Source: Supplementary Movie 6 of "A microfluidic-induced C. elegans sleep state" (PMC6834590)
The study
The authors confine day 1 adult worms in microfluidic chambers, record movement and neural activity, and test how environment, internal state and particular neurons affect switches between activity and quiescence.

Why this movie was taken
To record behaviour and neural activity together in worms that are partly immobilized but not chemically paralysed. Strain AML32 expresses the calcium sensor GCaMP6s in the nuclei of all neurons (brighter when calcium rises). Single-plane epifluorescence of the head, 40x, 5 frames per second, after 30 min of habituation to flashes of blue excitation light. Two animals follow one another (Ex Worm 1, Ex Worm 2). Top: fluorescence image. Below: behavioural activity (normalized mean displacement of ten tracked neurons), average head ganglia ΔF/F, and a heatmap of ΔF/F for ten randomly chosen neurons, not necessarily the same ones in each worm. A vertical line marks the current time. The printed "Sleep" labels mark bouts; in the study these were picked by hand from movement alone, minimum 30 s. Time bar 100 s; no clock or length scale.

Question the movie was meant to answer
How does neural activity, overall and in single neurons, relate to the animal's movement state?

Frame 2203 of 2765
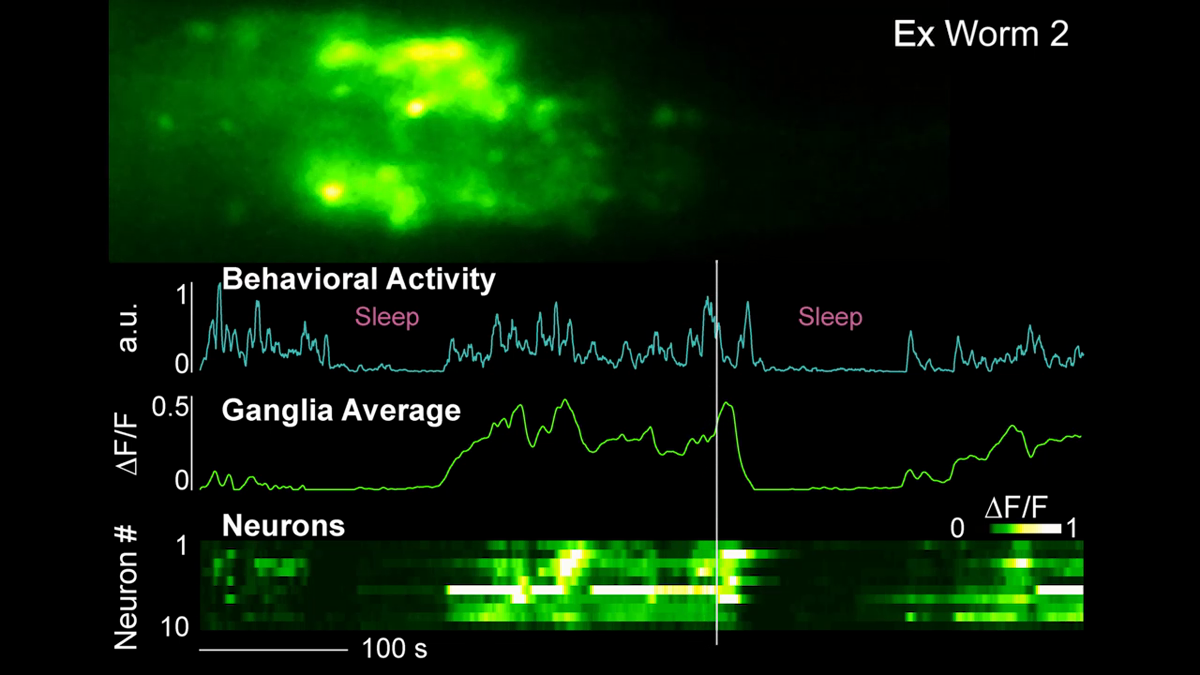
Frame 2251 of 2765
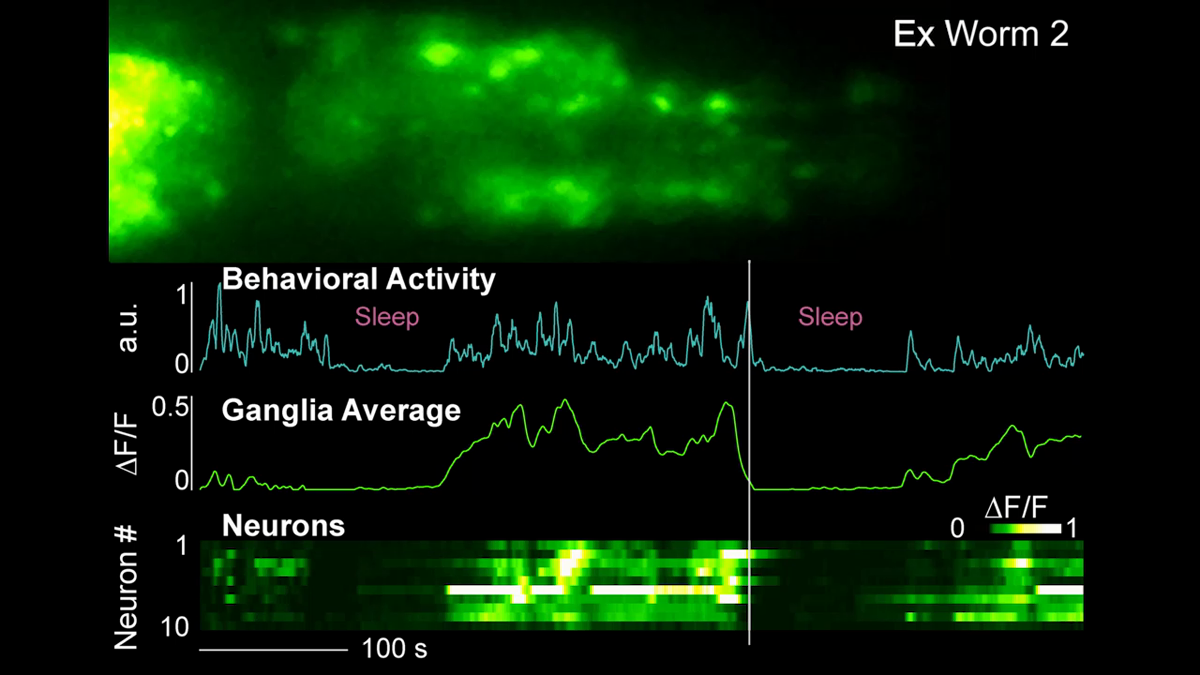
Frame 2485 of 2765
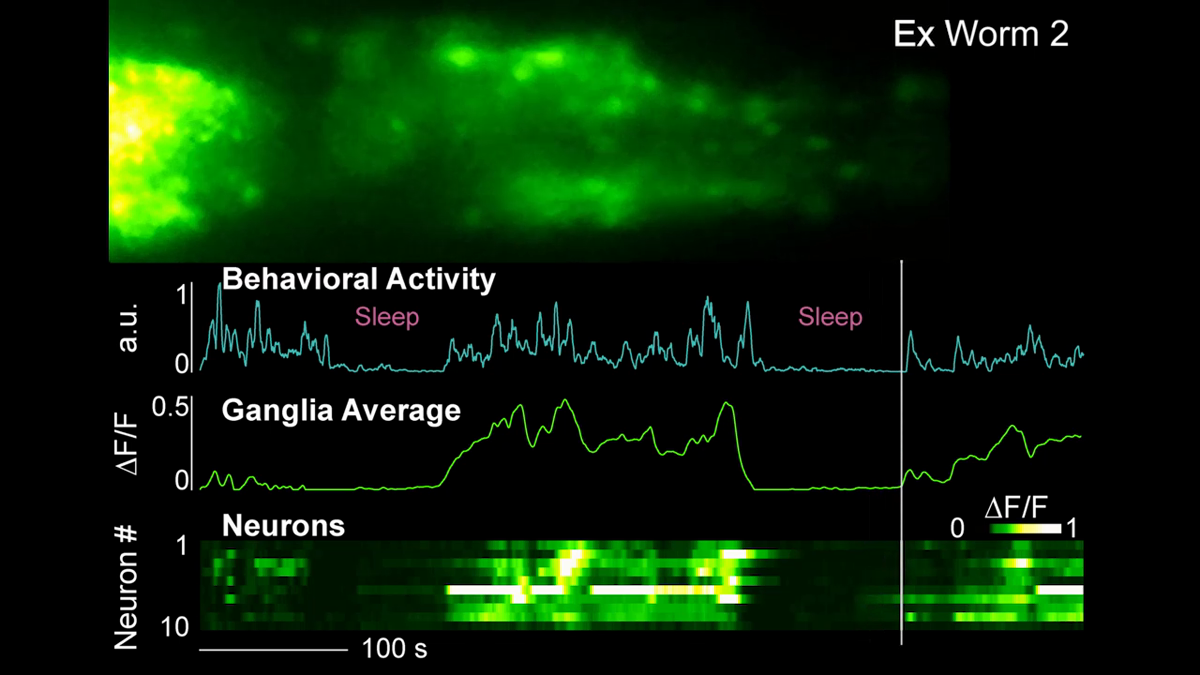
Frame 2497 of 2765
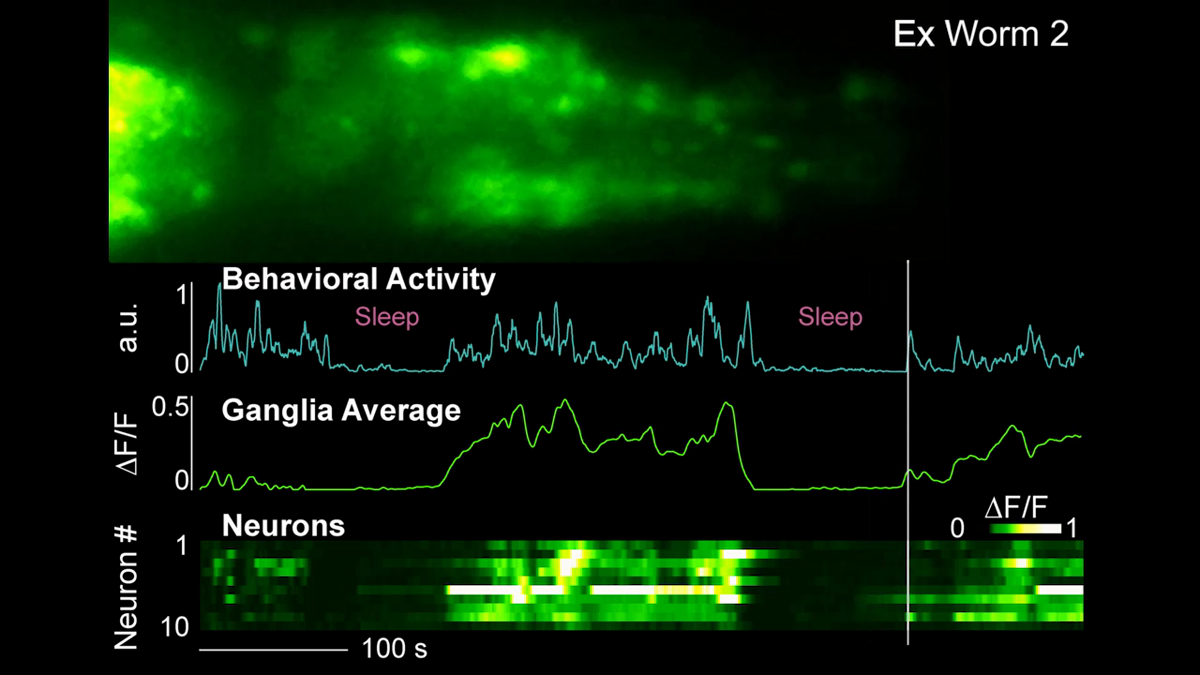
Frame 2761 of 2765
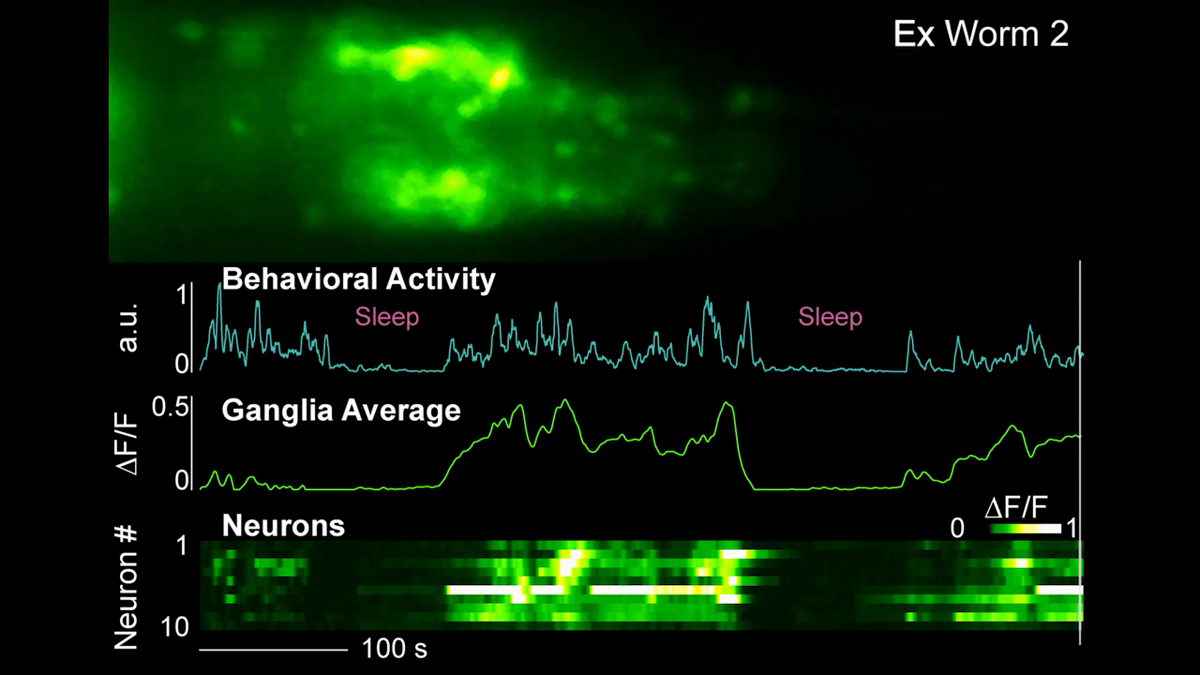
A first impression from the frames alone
The same handover between neuron groups ends in sleep once and in renewed wakefulness twice. Seen: at about 240-257 s the first-waking neuron falls nearly silent as the upper rows light up in a short diagonal sequence over roughly 15 s. The head then extends, the average sags, and the waking neuron returns by about 267 s. At about 355-365 s a similar handover (waking neuron off, upper rows and small anterior nuclei lingering, head advancing) runs on into the labelled sleep bout. At about 549-565 s the upper rows are active again, the head briefly advances and the average dips, and the waking neuron jumps back to maximum. Inference: the handover and forward extension may be a recurring branch point, where the network re-enters the awake state if the waking neuron is re-recruited and collapses into sleep if it is not. Sleep entry would then be a failed re-entry into an ordinary awake cycle and not a separate event. The background does not describe this, and it suggests a measurable decision point.

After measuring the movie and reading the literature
Worm sleep onset resembles one phase of waking
In one worm a neuron that comes on at waking fell fully silent twice while other neurons flared and the head slid forward, and one of those two times sleep followed, but the worm was also awake for long spells with that neuron off, so a decision point for sleep is not shown.

The question is whether a worm falls asleep by way of the same neural sequence that it runs while awake, with one 'waking neuron' deciding the outcome. The tests that would show this are missing or came out against it. Only two complete handovers exist, in one worm, and one ended in sleep, so outcome cannot be tested. The neuron is not needed for wakefulness. Cell identities and causal tests are absent.

What is seen is worth stating. In Worm 2 a nucleus at the front of the upper ganglion stays bright for long stretches of activity. Near 245 s it fades, other cells flare over about ten seconds, the head slides forward, and the nucleus returns by 265 s. From 347 s it fades again, others flare, the head extends about 200 pixels, and the network falls silent into labelled sleep. The third reported case, near 553 s, is no handover: the neuron was already off.

Whether the flares involve the same cells is unsettled. The most active rows differ (4, 3 and 2; then 2, 7 and 5), but profile similarity runs from about zero to 0.46 depending on which rows are counted. One anterior nucleus peaks last both times. An unlisted event near 215 s shares rows 7 and 5 with the sleep event, yet the waking neuron only dips and activity continues.

The rule fails plainly. The waking neuron stayed near zero for the first 100 s, covering about 80 s of wakefulness and the entry into the first sleep bout, and stayed low from 475 to 560 s while the worm was out of sleep. Head advance is not a specific sign either: about 3 of 30 advances lead into sleep.

Part of the dimming may be optical, since brightness falls as the head stretches forward (correlation -0.69). It is not the whole story: a 68-pixel advance at 298-303 s left the neuron bright.

The most economical reading, inferred and not shown, is the known motor cycle of plateau, turn and forward phase, from which quiescence began once. Worm 1 is only loosely similar. Movie 2 shows head extension in quiescence, without neural data.

The source paper does not discuss a branch point in the passages read, but Supplementary Fig. 8 plots brief off-gaps followed by a minutes-long one, and Figs 2, 4 and 5 were checked. The nearest opened paper already proposes that the locomotion circuit switches on RIS and sleep at motor transitions in larvae. What is left is one suggestive adult example.

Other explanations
1. True decision point, sleep as failed re-recruitment (about 8%). For: row 6 returns after 245 s and not after 355 s. Against: awake without row 6 in two long spells; first sleep entry without it; n = 2; nearly circular, since row 6 marks one kind of active wake.

2. Sleep imposed separately, for example by RIS, at any phase (about 12%; can coexist). For: Worm 1 row 4 (sleep-active, RIS-like in Fig. 4) rises from about 275 s before sleep; Fig. 5 shows RIS active in sleep bouts; the average falls by 82 units after the 353-364 s advance against 25 or less in other Worm 2 advances. Against: no sleep-active row among Worm 2's ten.

3. Movement or focus artefact as main cause (about 10%; probably contributes). For: single plane, 8x8 px hand-tracked regions, no red reference shown; average correlates with head position at -0.69 overall and -0.45 in wake; the reference-channel control in Fig. 5d is for RIS only. Against: a 68 px advance at 298-303 s left row 6 at about 0.80; single nuclei brighten while neighbours dim.

4. Diagonal as a display effect: the lag at 245 s is real (rows 3-4 at 247-249 s, row 2 at 254 s), but row order is arbitrary to us and only 'row 2 last' recurs (2 of 2).

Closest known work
Nearest opened: PMC7053779. Larvae in lethargus: mean RIM (reversal neuron) activity peaks about 30 s before sleep-bout onset; the model keeps forward/reverse cycling in motion bouts, with RIS and sleep, or only a brief stop, arising at a transition. Same: sleep entered from the ordinary motor cycle, stop or sleep as alternatives. Differs: identified cells, larvae, forward-to-reverse transition. Left as new: one unidentified-cell example in confined adults, plus 'row 2 last' (2 of 2 events, 1 worm).

PMC6736843 (opened): RIS as stop neuron in wake; photoactivation elongates the anterior third about 10%. PMC11326294 (opened): stereotyped neural sequences during turns, no sleep. PMC7939084 (opened): adult microfluidic sleep, gradual slowing, head relaxation and straight head posture.

Abstract only: PMC6624016 (looped dynamics predicting motor commands), PMC8570696 (RIM stabilises both states). Not opened: Nichols 2017 and Skora 2018 (named), Kato 2015 (recalled); they may already contain this.

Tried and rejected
My first claim that the sleep event was uncorrelated with the others held only for rows 1-5 and 7; with rows 8-10 it rises to 0.46 with 245 s, so it is withdrawn as evidence that the cells differ. Colour-bar readout first assigned black pixels to the bar's border; corrected. Head tracking is weak when the head is retracted (scores to 0.42 in Worm 2, near 0 at one point in Worm 1); Worm 1 advances (20) are therefore less reliable. Statistical outcome test not run: 2 complete handovers. Movie 2 tip detection is crude.

